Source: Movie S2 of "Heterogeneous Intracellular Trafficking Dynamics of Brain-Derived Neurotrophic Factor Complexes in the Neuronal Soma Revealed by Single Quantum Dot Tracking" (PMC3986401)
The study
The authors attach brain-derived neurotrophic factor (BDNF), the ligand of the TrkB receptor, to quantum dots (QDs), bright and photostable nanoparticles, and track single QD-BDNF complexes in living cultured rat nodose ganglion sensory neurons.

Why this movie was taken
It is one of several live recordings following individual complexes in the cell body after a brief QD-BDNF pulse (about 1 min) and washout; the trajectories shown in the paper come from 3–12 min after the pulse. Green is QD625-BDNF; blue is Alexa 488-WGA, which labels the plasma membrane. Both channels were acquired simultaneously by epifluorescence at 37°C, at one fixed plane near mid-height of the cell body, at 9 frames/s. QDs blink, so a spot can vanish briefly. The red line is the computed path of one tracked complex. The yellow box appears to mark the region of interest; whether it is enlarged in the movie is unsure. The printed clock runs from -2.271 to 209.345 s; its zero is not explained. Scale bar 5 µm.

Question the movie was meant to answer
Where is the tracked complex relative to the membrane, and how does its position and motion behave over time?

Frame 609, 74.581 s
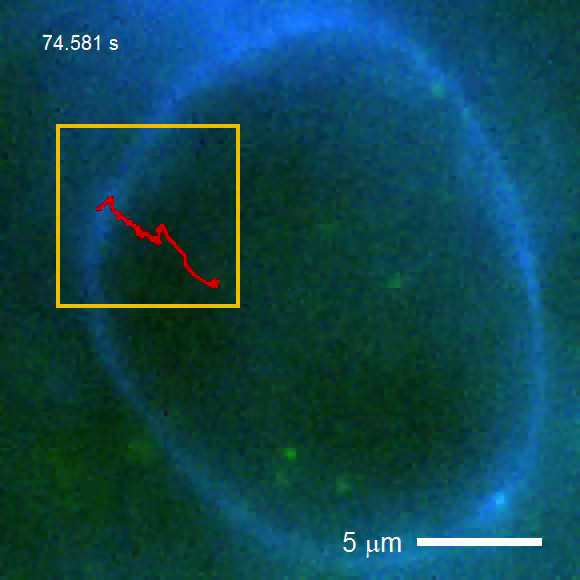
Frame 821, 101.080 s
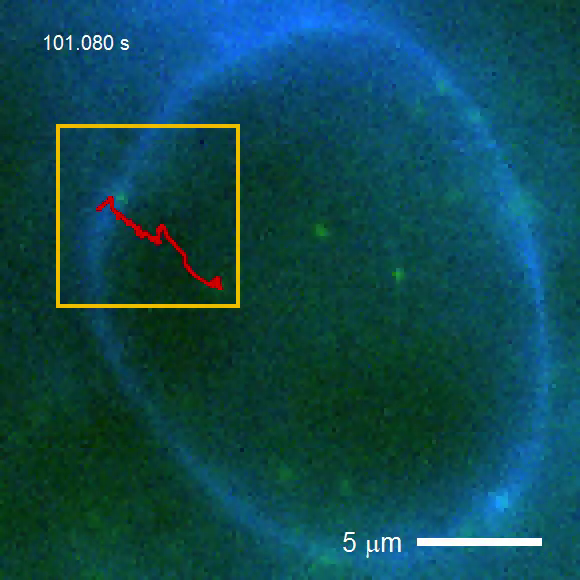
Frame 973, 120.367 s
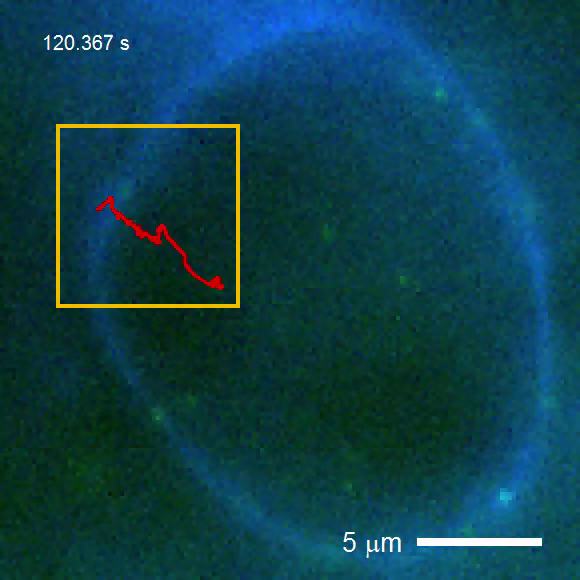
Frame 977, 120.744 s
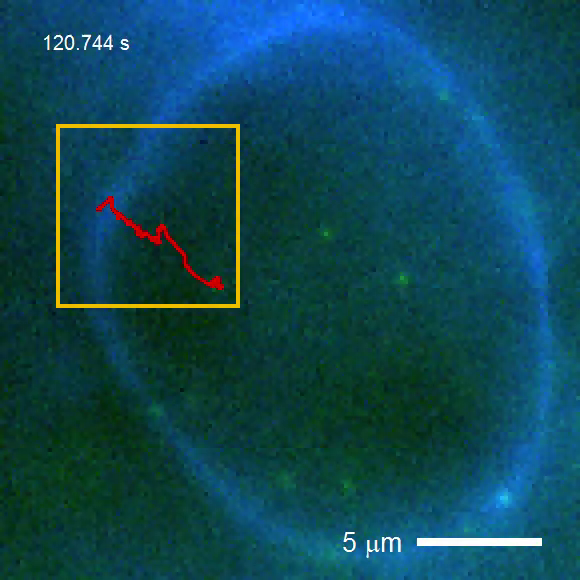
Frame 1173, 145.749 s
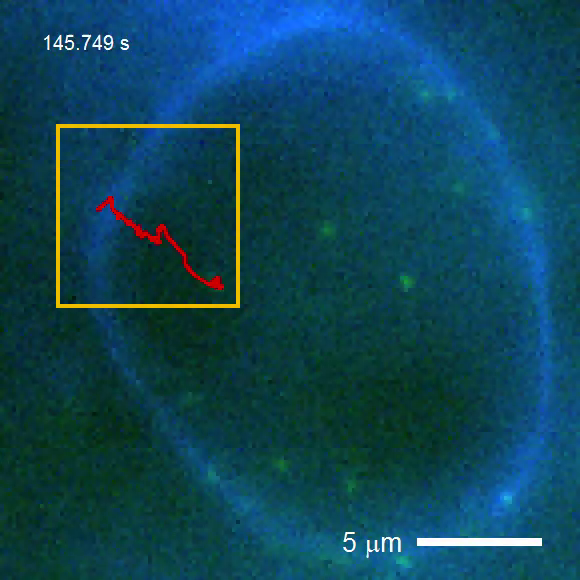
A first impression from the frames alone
The tracked complex stops abruptly after its fastest run and holds for over two and a half minutes while much of the soma creeps past. The path stops at 51.4 s and stays within about 0.4 µm to the end, with QD signal around its tip. Over the same period the rim and several interior complexes shift by about 0.3-1 µm. Simple loss of a motor would allow diffusion or carriage with the cytoplasm. Inference: the endosome is docked to something that moves less than the cortex, such as a perinuclear organelle, the nuclear envelope or a stable microtubule. Neither partner is labelled.

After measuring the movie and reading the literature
BDNF cargo parks while the cell slides past
After a fast run into a nerve cell body, one growth-factor particle stayed within about half a micron for over two and a half minutes while the cell outline slid by about half a micron; the long stop is already the paper's own result, and its mismatch with the cell is no larger than that of half of the neighbouring particles measured over the same time.

Tests that would identify a dock cannot be run here: nothing inside the cell is labelled, no filament was disrupted, and there is no fixed reference outside the cell. The cause of the hold is therefore untested, and everything below rests on one complex in one cell.

The stop itself is real. The complex enters from the left rim, makes a last fast run and stops at about 51 s. With the drawn line masked, no consistent spot is present at the tip before the run (0 of 3 windows), and a spot is present in 9 of 9 windows from 68 s on. Its position varies by about 0.1 µm SD, with a hop near 98 s and a slow creep afterwards.

Meanwhile the cell slides. Both rims shift right by about 0.6 µm from 59 to 203 s, a drift that began before the stop. I compared the parked complex with its neighbours over identical windows. From 57-75 s to 192-210 s the rim moved 0.48 µm right, six other complexes 0.41-0.77 µm, and the parked one not at all. This supports the first reader's observation. But the total mismatch with the rim, 0.49 µm, is exceeded by 3 of 6 neighbours, which wander in other directions. In the first part of the hold the parked complex moved with the cell (mismatch 0.10 µm), and two others, bot283 and TR421, also hardly moved in x over their shorter tracks. My earlier figure of 0.7 µm came from extrapolated slopes and is withdrawn.

So simple carriage as one block is excluded, but for several complexes, not for this one in particular. The visible candidate dock, a dark body beside the tip, moves with the cell. In Movie S4, the only other movie measured, a parked complex also lags, by an amount typical of its neighbours. Slow creep that happens to cancel drift remains possible.

The source paper already reports the stop: Fig 5C plots this trajectory, circles the confined phase and gives its MSD, and the text presents minutes-long immobility as new, suggesting motor stalling in a crowded cell or endosome merging. In what I read it does not compare the complex with cell motion. Later work supplies ordinary restraints, such as ER tethers and motor-engaged pauses.

Judgement: a published pause; the added drift comparison is real but non-specific. Docking is about 12% likely.

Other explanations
1) Docking to a structure that moves less than the cortex, the first reader's view (about 12%). For: zero net x drift. Against: for the first ~25 s of the comparison it went with the rim (0.10 µm mismatch); 3 of 6 neighbours mismatch more; it creeps and hops; the one visible large candidate, a dark body left of the tip, has edges that move about +0.5 to +0.9 µm with the cell over the hold. That body is unidentified, and blur or rim glare may shift its apparent edges.
2) Slow active or random creep that happens to cancel cell drift (about 10%). For: hop near 98 s and later creep. Against: needs a near-cancelling speed. Not excluded by lab-frame data.
3) Artefact: linking to background, another complex or a camera defect (about 3%). Against: 0 of 3 windows with a spot before, 9 of 9 from 68 s, and the spot moves.
4) Stage drift instead of cell movement: cannot be separated, since regions outside the cell gave small or failed shifts. If it is stage drift, the complex moved against the stage, so 'holding still' would be a chance of the frame; this weakens the docking reading and overlaps with rival 2.

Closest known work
Nearest: PMC3986401 (the source, read): same complex, stop and confinement; what is left is only the measured comparison with cell drift in one cell, which turned out non-specific. PMC4930482 (passages read): RNF26 on ER retains a relatively immobile perinuclear vesicle cloud, non-neuronal. PMC8316374 (passages read): SNX19 tethers endolysosomes to ER and raises the confined fraction. PMC12937800 (opening read): pauses are motor-engaged states, not passive drifting. PMC9008462 (passages read): stationary and paused QD-BDNF in DRG axons, not soma. PMC10505911 (search abstract only): vimentin as perinuclear anchor.

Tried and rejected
Linker artefact or pre-existing spot: rejected by masked fits. Simple rigid or affine carriage with the cell: does not fit the tip, but it does not fit several neighbours either. The 0.7 µm mismatch first obtained is withdrawn in favour of 0.49 µm over matched windows. Docking on the dark body: its edges move with the cell. First coordinates for central complexes were wrong, redone in a check. Phase correlation failed in a check, redone; outside-cell regions unreliable. Angular rim search hit image borders and is not used.

